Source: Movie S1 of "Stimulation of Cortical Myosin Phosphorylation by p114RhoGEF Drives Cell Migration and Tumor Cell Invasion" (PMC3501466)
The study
The authors use siRNA to deplete p114RhoGEF or GEF-H1, two exchange factors that activate the small GTPase RhoA, and test what each does in the migration of epithelial sheets and of single tumour cells, on different surfaces and in 3D matrices.

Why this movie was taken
It is the control for the single-cell migration tests. The cells are MDA-MB-231, an invasive human breast cancer line, transfected with non-targeting control siRNA and plated sparsely on dishes without any matrix coating. It is meant to be compared with matching movies of cells depleted of p114RhoGEF or GEF-H1. The image is a single grey transmitted-light view with no fluorescent marker. It was recorded at 37°C with a 10x objective; the caption gives 6 hours in 100 frames, so about 3.6 min per frame. No clock or scale bar is visible in the frames shown.

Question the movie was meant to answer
How do control cells move on an uncoated surface, how far do they go, and what shapes do they take as they do so?

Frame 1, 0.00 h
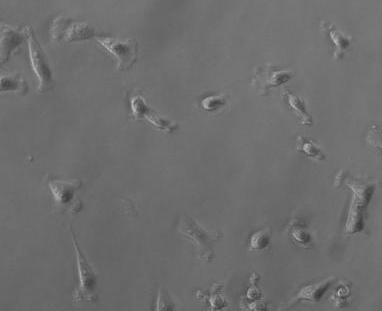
These breast cancer cells crawl as individuals, because MDA-MB-231 cells are largely mesenchymal and form few stable junctions. In such cells generally, Rac and Arp2/3-driven actin assembly pushes out a thin lamella, integrins grip the substrate, and RhoA, through ROCK and myosin II, contracts the body and pulls the tail free. On this uncoated dish the grip probably depends on adsorbed serum proteins and matrix the cells secrete. p114RhoGEF and GEF-H1 each switch RhoA on, and GEF-H1 is also restrained by binding microtubules. Control siRNA should leave both in place, so this movie sets the baseline for speed, path and shape.

The population starts out sparse, attached and mixed in shape. Some cells already look polarised: one near the lower left tapers into a long thin tail opposite a broad ruffled end, and a triangular cell near the upper left spreads a thin lamella away from its pointed end. Others are compact, with a thick, refractile body and little visible lamella, so they are probably weakly spread or contracted. A few along the bottom look knobbly, which could mean blebbing, dying cells or clumped debris. A few neighbours touch, but most have open substrate around them. Polarity suggests a direction of travel; only later frames can show movement.

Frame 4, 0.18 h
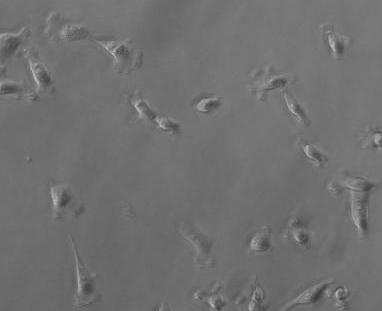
These cells are pairing steady protrusion with abrupt release of the rear, as mesenchymal crawling would predict. The spindle-shaped cell at upper left stays stretched for most of the interval, then pulls in its upper end within about one frame (under 4 min), leaving a shorter, thicker body and a faint remnant near the old tip. That fits a tail under tension losing its grip, probably through RhoA-ROCK-driven myosin contraction, though adhesion failure alone could trigger the recoil. Its neighbour meanwhile pushes a thin protrusion toward its lower end.

The triangular cell keeps advancing its ruffled lamella while its tail stays anchored beside its neighbour, so it stretches more than it travels. The long-tailed cell at lower left shifts only slightly toward its broad end, supporting that end as its front.

The T-shaped mass at right now looks like two overlapping cells. One knobbly cell at the bottom has elongated, which argues against its being mere debris.

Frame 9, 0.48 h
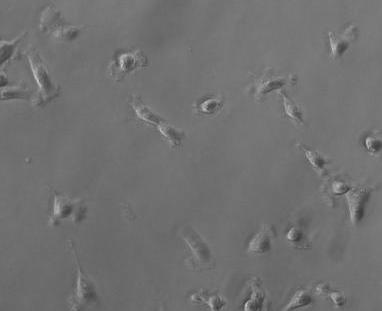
Rear release now spreads through the population, and losing an anchor can change a cell's whole shape. The triangular cell frees the tail tethering it to its neighbour by about 0.30 h, then gathers into a thick, compact body by 0.42 h with a thin skirt still around it. Tension stored during its earlier stretching was probably released, with actomyosin contraction drawing the body in.

The T-shaped pair resolves into two cells, confirming the overlap. The lower cell shortens its tail by 0.30 h. The upper cell fans out a lamella away from its partner, then between 0.42 and 0.48 h its flat body collapses into a compact mass toward that fan, uncovering the partner's broad end. Tail release or contact-triggered contraction could both explain this.

Protrusion continues elsewhere: the upper-left spindle widens its lower end into a fan, supporting that end as its front, and the upper-right cell extends a new lobe. Most cells have still travelled less than a body length.

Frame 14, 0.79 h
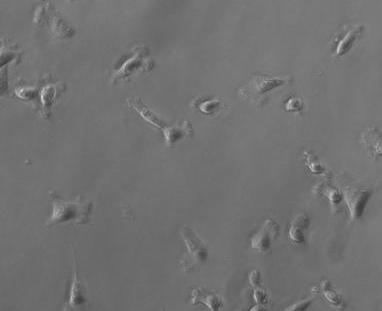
The cells are cycling between contraction and fresh spreading, which changes shape faster than position. Between 0.48 and 0.55 h two spindle cells at right snap into small round bodies within one frame. One loses contact with its partner and stays round. The other sends out ruffles from 0.67 h. Mitotic rounding is usually slower, so tail recoil under myosin tension fits better, though later frames must exclude division for the cell that stays round.

The upper-left spindle follows between 0.61 and 0.67 h: its upper end retracts and its lower fan shrinks to a narrow stub, while its touching neighbour also shortens. By 0.79 h ruffles appear at its top and side, so the front I assigned to its lower end did not persist.

Respreading follows elsewhere. The formerly triangular cell elongates with ruffles at both ends, the right-edge cell flattens, and the partner left behind spreads a lamella opposite its pointed end. Probably Rac-driven protrusion rebuilds as contractility eases. Net travel remains small.

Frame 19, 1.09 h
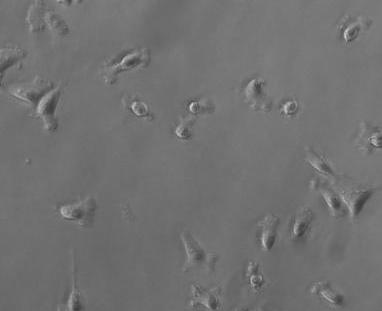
The cells again release within minutes and respread far more slowly, and cell-cell contacts are now among the attachments that fail. The linked pair near the centre stays stretched until 0.85 h, but by 0.91 h the two cells have separated and drawn into compact bodies on either side of the lost link. Recoil of both suggests tension across their contact, probably from RhoA-driven myosin, though release of their outer ends may have contributed. Both remain compact afterward.

The flat cell beside the persistently round one pulls in its pointed end over the same interval, and the upper-right cell shortens between 1.03 and 1.09 h.

Recovery is gradual: the contracted pair at far left lengthens and spreads while still touching, and several compact cells at right become spindle-shaped. The four-cornered cell at left loses its rear corners while keeping a broad lamella opposite, turning spreading into polarity. The round cell still has not divided after about half an hour, so mitosis remains possible.

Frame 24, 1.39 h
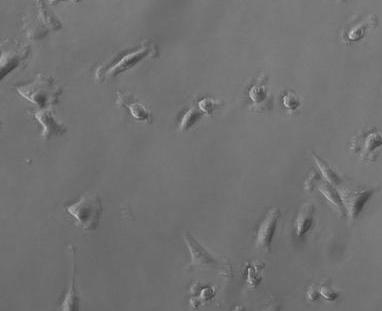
The cells keep alternating between sudden contraction and slow spreading, and one now turns a stable front into real displacement. The formerly four-cornered cell at left keeps its broad lamella, shifts its body into it and draws its narrow rear forward. That is the expected mesenchymal sequence, with persistent Rac-driven protrusion probably coupled to myosin-based rear retraction.

In the far-left pair, the lower cell stays stretched until 1.21 h, then loses its upper point and rounds by 1.27 h. It sends out new ruffles away from its partner within minutes, while the partner's lamella spreads into the vacated space. Their contact narrows but still holds at 1.39 h; contact inhibition may be turning the new ruffles outward.

The two halves of the separated central pair stay apart, but the lower one exchanges partners: by 1.15 h it is joined to the compact oval cell on its other side, and it then elongates against that new neighbour. Contacts in these cells are thus lost and remade quickly with whichever cell is in reach. The ex-triangular cell extends both ends, stretching without clear travel. Other cells contract: one at bottom centre by 1.27 h, and the round cell's neighbour by 1.39 h. The round cell remains undivided and now shows small ruffles, weakening the mitotic explanation.

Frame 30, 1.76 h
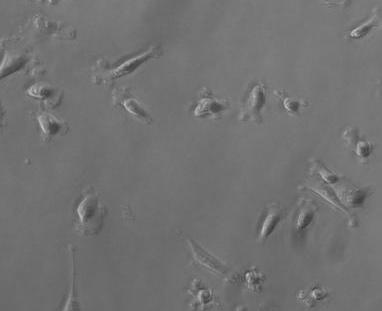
Retraction here resets polarity without abolishing motility: an end that has just let go can become the next site of protrusion. In the cluster at right, the upper spindle cell loses its pointed end between 1.45 and 1.52 h, then ruffles there by 1.58 h and rebuilds a lamella on the same side. Rac activity probably recovers locally after a burst of RhoA-myosin contraction.

Its large triangular neighbour withdraws its lower corner by 1.64 h, while the cell between them elongates and shows a small ruffled tip beyond that corner. Space freed by the retreating neighbour may have helped. The right-edge cell collapses abruptly after 1.70 h, leaving a ruffled lobe extended.

The persistently round cell now extends protrusions on two sides without dividing, further weakening mitosis, while its neighbour elongates and spreads. The cell released from the central pair and its new oval neighbour draw together into one overlapping mass; its former partner remains separate and polarised. The far-left pair keeps touching until about 1.70 h; its lower cell then contracts, opening a gap.

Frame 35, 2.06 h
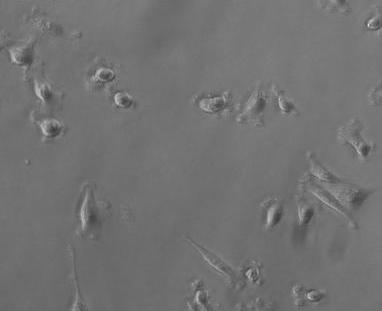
Tail release now moves several cell bodies forward, because the end that lets go lies opposite an established lamella. The long ex-triangular cell keeps its ruffled lower end while its far end pulls in between 1.88 and 1.94 h, gathering the body toward the ruffles. Its lower neighbour, ruffling toward it, holds a thin tail until 2.00 h, then rounds by 2.06 h with its body shifted forward. The large cell at the left edge likewise frees its outer end by 2.00 h and moves inward. RhoA-ROCK-driven myosin tension probably powers these recoils, while the lamella's firmer adhesions set their direction.

Release is not always followed by a lasting front: the formerly four-cornered cell narrows into a spindle with a small side ruffle, so its broad lamella was temporary. The right-edge cell respreads its surviving lobe into a lamella. The persistently round cell elongates without having divided, making mitosis very unlikely.

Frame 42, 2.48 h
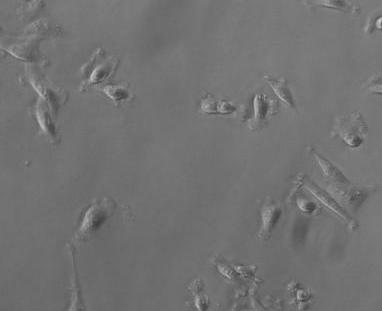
Retraction now does more to turn cells than to stall them, since the end that lets go decides which protrusion becomes the front. The formerly four-cornered cell stays a spindle until 2.30 h, then loses its upper end by 2.36 h and gathers toward its small side ruffle, which widens into a lamella. Myosin recoil probably removed the old axis, leaving Rac-driven protrusion at the side unopposed.

The fan-shaped cell at right draws in its rear by 2.30 h and keeps a broad lamella ahead of a compact body, a clear front-rear shape. The bottom spindle recoils between 2.12 and 2.18 h toward its knobbly neighbour and remains beside it, perhaps anchored by that contact.

Elsewhere spreading is slower: the two compact cells at upper left flatten, and the far-left pair elongates and closes its gap. The overlapped central mass shows two bodies again by 2.48 h, more likely the same two cells than a division. The long tail at lower left stays anchored, so release is not synchronised.

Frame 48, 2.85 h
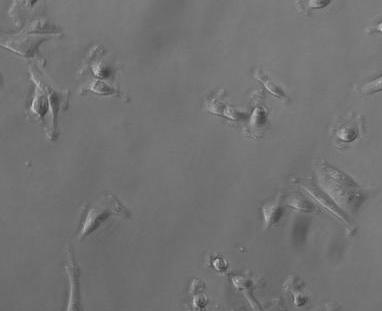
Neighbouring cells now slide along and over one another, so contact does not reliably stop protrusion here. In the far-left pair, the lower cell draws up its lower tip by 2.55 h. From 2.61 to 2.79 h a narrow process, probably from its partner, extends past it into the vacated ground, leaving two bodies side by side. Weak contact inhibition would explain this, although retreat also freed adhesive space.

At lower left the long thin tail stops behaving as a passive rear. By 2.55 h a thicker, ruffled front has appeared partway along it and creeps toward the tip, leaving a broader process behind. Probably the cell is reversing, with Rac-driven ruffling advancing along its own tail; the body lies largely outside the field, so a second cell following the same track cannot be excluded.

At right, the upper spindle abruptly loses its pointed end between 2.61 and 2.67 h, gathers onto its neighbour, then respreads broadly by 2.85 h, repeating the myosin recoil and slower Rac-type recovery. The compact cell beside the long spindle flattens toward the cell next to it. The formerly four-cornered cell narrows its new lamella into a ruffled arm, whereas the fan-shaped cell's body advances into its shrinking fan. One bottom cell rounds from 2.55 h and stays round; contraction, mitotic entry or death remain possible.

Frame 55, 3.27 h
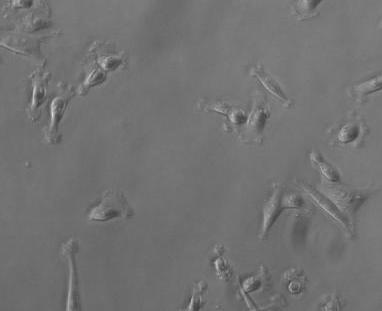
Release at one end now splits pairs and redirects cells, and a long-anchored tail becomes protrusive to its tip. In the far-left pair, both cells keep their stretched upper attachments until 3.03 h. By 3.15 h these are gone and the left cell has rounded, which fits myosin recoil as adhesions fail. It then ruffles at both ends, while its partner keeps a ruffled lower foot and a gap opens between them.

The formerly four-cornered cell drops its tail by 2.91 h and more slowly rebuilds a fan-shaped lamella on the opposite side, probably Rac-driven. At right, the upper cell narrows from about 3.15 h into a spindle, uncovering its triangular neighbour, so much of the earlier broad outline was overlap. The lower upper-left cell stays spread until 3.21 h, then loses its outer corner by 3.27 h.

At lower left the ruffled front that was climbing the thin tail reaches its tip by about 3.0 h and widens there, with a thick process now filling what had been a fibre. The old tail probably offered ready-made adhesions for the reversed front. The rounded bottom cell elongates without clear division, favouring contraction over mitosis or death.

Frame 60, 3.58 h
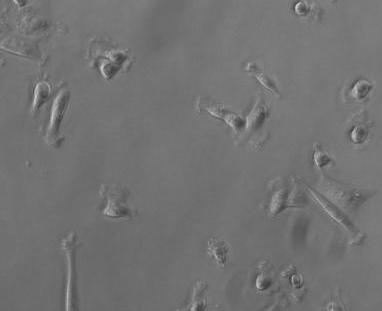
The cells release at scattered times, each recoil drawing its body toward whatever still holds, which argues for local tension rather than a shared trigger. The left spindle of the right cluster drops its tail between 3.45 and 3.52 h and gathers beneath a spreading lamella, so release aids advance there. The lower cell of the upper-left pair stays stretched until 3.52 h, then rounds against its partner by 3.58 h, while the right-edge spindle collapses equally fast. RhoA-ROCK-driven myosin probably supplies the tension, though weakening adhesion would also free these ends.

The cell above the large triangular one compacts by 3.45 h and draws away, but a thin strand still joins them, so contact can tether as well as permit sliding. The upper spindle shortens its lower end by 3.33 h and extends it again more slowly. The long spindle beside the triangular cell gains a ruffled foot, showing that protrusion continues without retraction.

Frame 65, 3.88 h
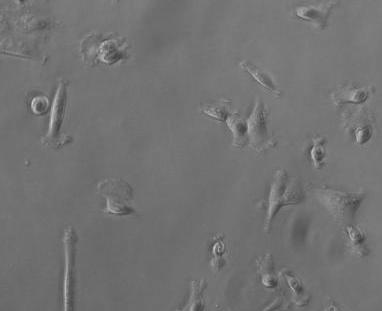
Tension stored in stretched cells is now converted into displacement, and a cell-cell tether finally fails. The long spindle at right stays stretched until 3.70 h, then by 3.76 h its upper end is gone and its body has gathered at the ruffled foot, probably by myosin recoil toward the firmer grip. The strand linking the compact cell to the large triangular one holds until 3.82 h but is gone by 3.88 h; the triangular cell's corner draws back and the compact cell keeps a short ruffled stub, so that contact was bearing load.

Slower protrusion continues. The left cell of the right cluster regrows a pointed process from 3.76 h where it had released its tail, the formerly four-cornered cell smooths and widens its fan with little body advance, and the top-right cell spreads from round.

The left cell of the far-left pair rounds by 3.64 h and stays round; mitosis or contraction remain possible. The knobbly bottom cell smooths and extends a lobe, arguing against death.

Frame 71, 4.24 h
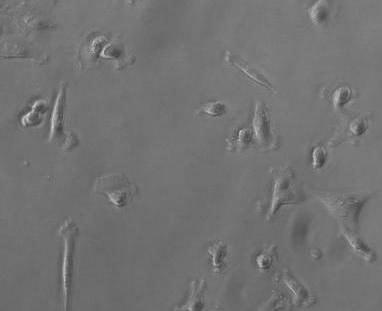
The round cell of the far-left pair now divides, settling the earlier question in favour of mitosis. After about half an hour as a smooth sphere it is still single at 4.18 h, but by 4.24 h a deep furrow separates two similar lobes. In animal cells generally, RhoA, activated at the equator mainly by Ect2, drives such a furrow through actomyosin (PMC2680334), so a related contractile machinery serves both division and migration. Separation of the daughters is not yet shown.

In the central cluster, the strand between the left and middle cells holds until 4.18 h, then fails by 4.24 h as both compact; the middle cell stays beside its right neighbour. This fits recoil under shared tension rather than division.

Contact also re-forms: the large triangular cell's lower corner meets the former long spindle that had recoiled below it, and that cell elongates again from about 4.12 h, drawn out in line with the corner. The compact cell that had lost its strand stays separate. The upper spindle advances a ruffled tip while its tail stays nearly fixed. The upper-right lower cell rounds by 4.00 h, then extends a thin lamella.

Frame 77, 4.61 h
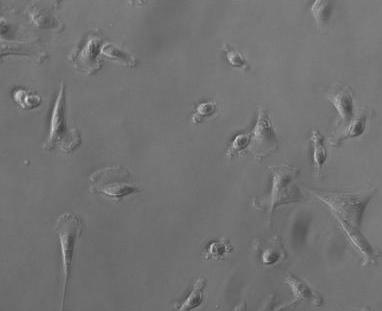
The mitotic cell has split into two daughters, but these have not yet re-adhered. The lobes are joined only narrowly at 4.30 h, then the pair swings round and shifts together. They become knobbly around 4.48-4.55 h and are smoother but still round at 4.61 h. The swivelling suggests weak substrate grip, and a midbody bridge probably holds them together; cortical contraction may cause the brief blebbing.

The upper spindle drops its tail between 4.24 and 4.30 h and gathers toward its ruffled tip. It rounds, then slowly regrows ruffles at both ends, so this release brings displacement but not a lasting front.

The long cell at lower left now widens its ruffled end into a fan, while the body shifts toward it and the opposite end thins. The former tail has become the front, probably with Rac-driven protrusion there and tension building behind it.

Slower spreading continues: the upper-left pair extends apart, the compact cell above the triangular one elongates, and the two upper-right neighbours come into contact.

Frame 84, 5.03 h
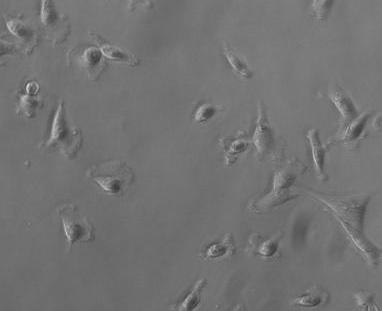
The long cell at lower left completes its reversal of polarity: its thin rear holds until 4.73 h and has snapped in one frame later, under 4 min, with the body drawn up behind the fan. RhoA-ROCK-driven myosin tension probably broke the weaker grip. The front edge itself advances little, so release mainly moves the body, and a side lamella widening by 5.03 h may already be turning the cell.

The daughters leave mitosis out of step. Both remain knobbly until about 4.73 h, but by 4.85 h one has flattened and ruffled while its sister stays round and attached beside it. This suggests adhesion recovers locally in each cell; a persistent midbody is still possible.

Elsewhere, the formerly four-cornered cell retracts its pointed side by 4.67 h, then widens its lamella there. In the two overlapping cells beside the large triangular one's corner, the lower tail is lost between 4.73 and 4.79 h; one body then compacts while the other lies broad and flat beneath it, so recoil untangles the overlap. The flat triangular cell at lower right collapses between 4.97 and 5.03 h. The isolated upper cell lengthens slowly into a spindle.

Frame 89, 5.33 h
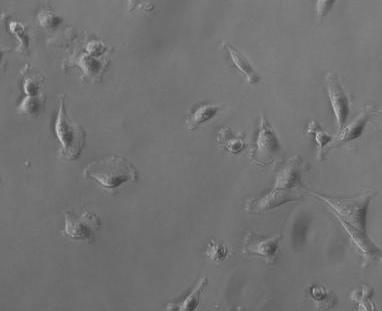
The second daughter now completes its exit from mitosis: its sister re-compacts by 5.09 h, and from 5.15 h the round daughter extends a ruffled lamella away from her. That is about 0.9 h after furrowing, so re-adhesion is much slower than division. The two still touch, and a midbody cannot be excluded.

Recoil continues elsewhere. The outer cell of the upper-left pair shortens by 5.21 h, then rounds against its partner by 5.27 h. The upright spindle at right loses its lower end between 5.27 and 5.33 h and gathers upward, probably under RhoA-ROCK-driven myosin tension. In the cell beside the daughters, losing a rear side corner by 5.33 h leaves one tail opposite one lamella, simplifying its polarity.

The formerly four-cornered cell widens into a crescent, with its body spread along the rear and edging forward. The long lower-left cell drops its tail by 5.15 h, compacts and ruffles at the side, so its fan was not a lasting front. One bottom-centre cell shrinks to a knobbly mass, perhaps blebbing, as its neighbour flattens.

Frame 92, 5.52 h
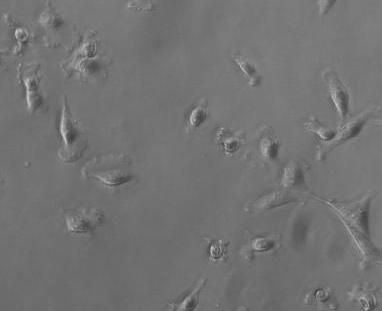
Rear release keeps resetting individual cells while others steer by reshaping a lamella. The tailed cell near the centre stays stretched until 5.45 h, then by 5.52 h it has lost its tail and gathered into a compact body slightly toward its former front. Its lamella has largely gone too, so recoil, probably driven by RhoA-ROCK-myosin, moved the body without leaving a strong leading edge. The spindle to its left compacts over the same interval, and the flat bottom cell draws in its corners by 5.45 h.

The cell beside the daughters keeps its tail anchored but concentrates its side lamella at the end opposite, probably focusing Rac-driven protrusion there and aligning front and rear. The crescent cell does the reverse: one side of its fan withdraws from 5.45 h, breaking its symmetry.

The upper daughter enlarges its ruffled lamella away from her sister, who spreads, then narrows by 5.52 h; they still touch. The bottom-centre knobbly cell remains unspread, so blebbing versus death stays unresolved.

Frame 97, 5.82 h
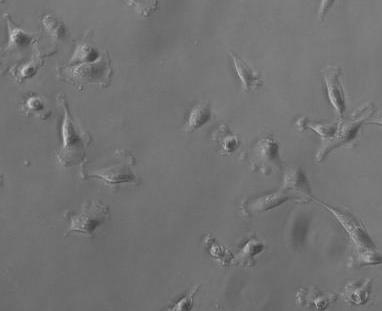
The two daughters finally part, about 1.5 h after furrowing, and they do so abruptly. They stay in contact to 5.70 h, the upper one pulling away behind its ruffled lamella; by 5.76 h a gap separates two compact bodies. Recoil on both sides suggests their link bore tension, so opposed crawling probably helped break it, though whether that link was a midbody or simple adhesion cannot be told. By 5.82 h the upper daughter ruffles again while her sister stays rounded.

The large triangular cell loses its upper outer corner between 5.76 and 5.82 h and narrows into a spindle still tethered to its neighbours, again fitting RhoA-myosin tension beating the weakest grip. The crescent cell's fan shrinks to a side lobe, a slower loss of its front.

Recovery runs alongside: the upper-left pair's lower cell spreads a broad lamella, and the top-left round cell becomes pointed. The bottom-centre knobbly cell elongates toward its neighbour, favouring active blebbing over death.

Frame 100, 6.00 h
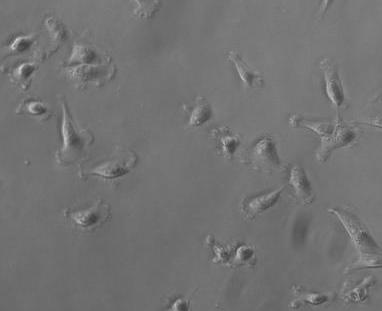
The tether from the long triangular cell at right finally fails, so here too contact bears load until it gives way. The long cell's thin end stays attached to the flat cell beside it until 5.94 h, but is free and shortened by 6.00 h. That neighbour had already begun narrowing and ends as an oval, still touched or nearly touched by the thin tail of its other partner, which had drawn into a tapered spindle by 5.88 h. This fits RhoA-ROCK-myosin tension on both sides, though a weakened grip may have come first.

The crescent cell keeps its rear corner to 5.94 h, then loses it by 6.00 h and gathers toward its surviving side lobe, reorienting as that lobe becomes the likely front. Between 5.82 and 5.88 h, the outer top-left cell and the lower-left cell also lose pointed corners and compact. The lower daughter begins to ruffle and elongate, so she resumes motility after separation.

The movie ends with a consistent control pattern: slow spreading, abrupt recoil and frequent changes of front, giving mostly short, turning movements rather than sustained runs.

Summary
These MDA-MB-231 cells move by coupling thin, ruffling lamellae to tension that builds between front and rear. Probably Rac-driven actin pushes the front while RhoA-ROCK-myosin contraction loads the rear, although no molecule was imaged. Spreading took tens of minutes, whereas recoil often finished within one or two frames (about 4-7 min), as in the cells rounding at 0.55 h and the long spindle that lost about half its length by 3.76 h. Release advanced some bodies toward an existing lamella (1.94 and 3.76 h), but often reset the front instead. The four-cornered cell became a spindle, then a fan by 3.27 h and a crescent by 5.33 h; at 6.00 h it still tapers opposite a side lobe. The long lower-left cell probably turned its former tail into a front: a ruffled front climbed the tail from 2.55 h, reached its tip near 3.0 h, and the new rear snapped in by 4.79 h. Its body was partly outside the field meanwhile. Neighbours touched, slid, separated and changed partners without forming a lasting sheet. One cell rounded by 3.64 h, furrowed by 4.24 h, and its daughters parted by 5.76 h.

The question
Control cells move individually and intermittently, with frequent turns. Three that could be followed to the end (the four-cornered, the long lower-left and the initially round upper cell) finished about 1.5 median body lengths from their start. The four-cornered and round cells covered at least twice their net distance on the way, so much of their movement cancelled out. Others, such as the large triangular cell, mostly stretch in place. Shapes interchange among spindle, triangle, fan, crescent and compact body; 1.39, 3.27 and 4.61 h show this range. The movie answers shape and style of movement clearly, but distance only partly: without a scale bar I cannot give micrometres or speed, and three cells are few. It cannot show what either GEF contributes without the depleted cells.

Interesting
A recently released end can protrude again within minutes (1.52-1.58 h), and an old tail can become the track for a new front (2.55-3.03 h). Local Rac may recover after a RhoA burst, or residual adhesions may guide regrowth. In other cells with biosensors, high RhoA precedes retraction, and Rac1 rises before protrusion and also peaks during retraction (PMC8942371), which supports the first idea without proving it here. RhoA and Rac biosensors with labelled paxillin would test it, as would comparing recoil and regrowth after each GEF is depleted; in U2OS cells GEF-H1 is needed for travelling waves of Rho activity (PMC6784142).

Contacts in this weakly cohesive line seem to bear load: both partners draw back when links fail at 0.91, 3.88 and 6.00 h. I am moderately sure, because a loosening substrate grip could come first. Contact is also readily replaced, since one cell released at 0.91 h had joined a different neighbour by 1.15 h. Laser cutting of links, traction-force imaging and staining for cadherins or retraction fibres would help.

After division, one daughter respreads by 4.85 h while her sister begins near 5.15 h, and they part only by 5.76 h. Opposed crawling may help break a midbody or simple adhesion: in human fibroblasts whose midbody had been lost, traction from migrating daughters can rupture the bridge (PMC5823655). This is one division, so generality is unknown. Imaging tubulin, a midbody marker and adhesions in many divisions, with and without each GEF, would distinguish these.

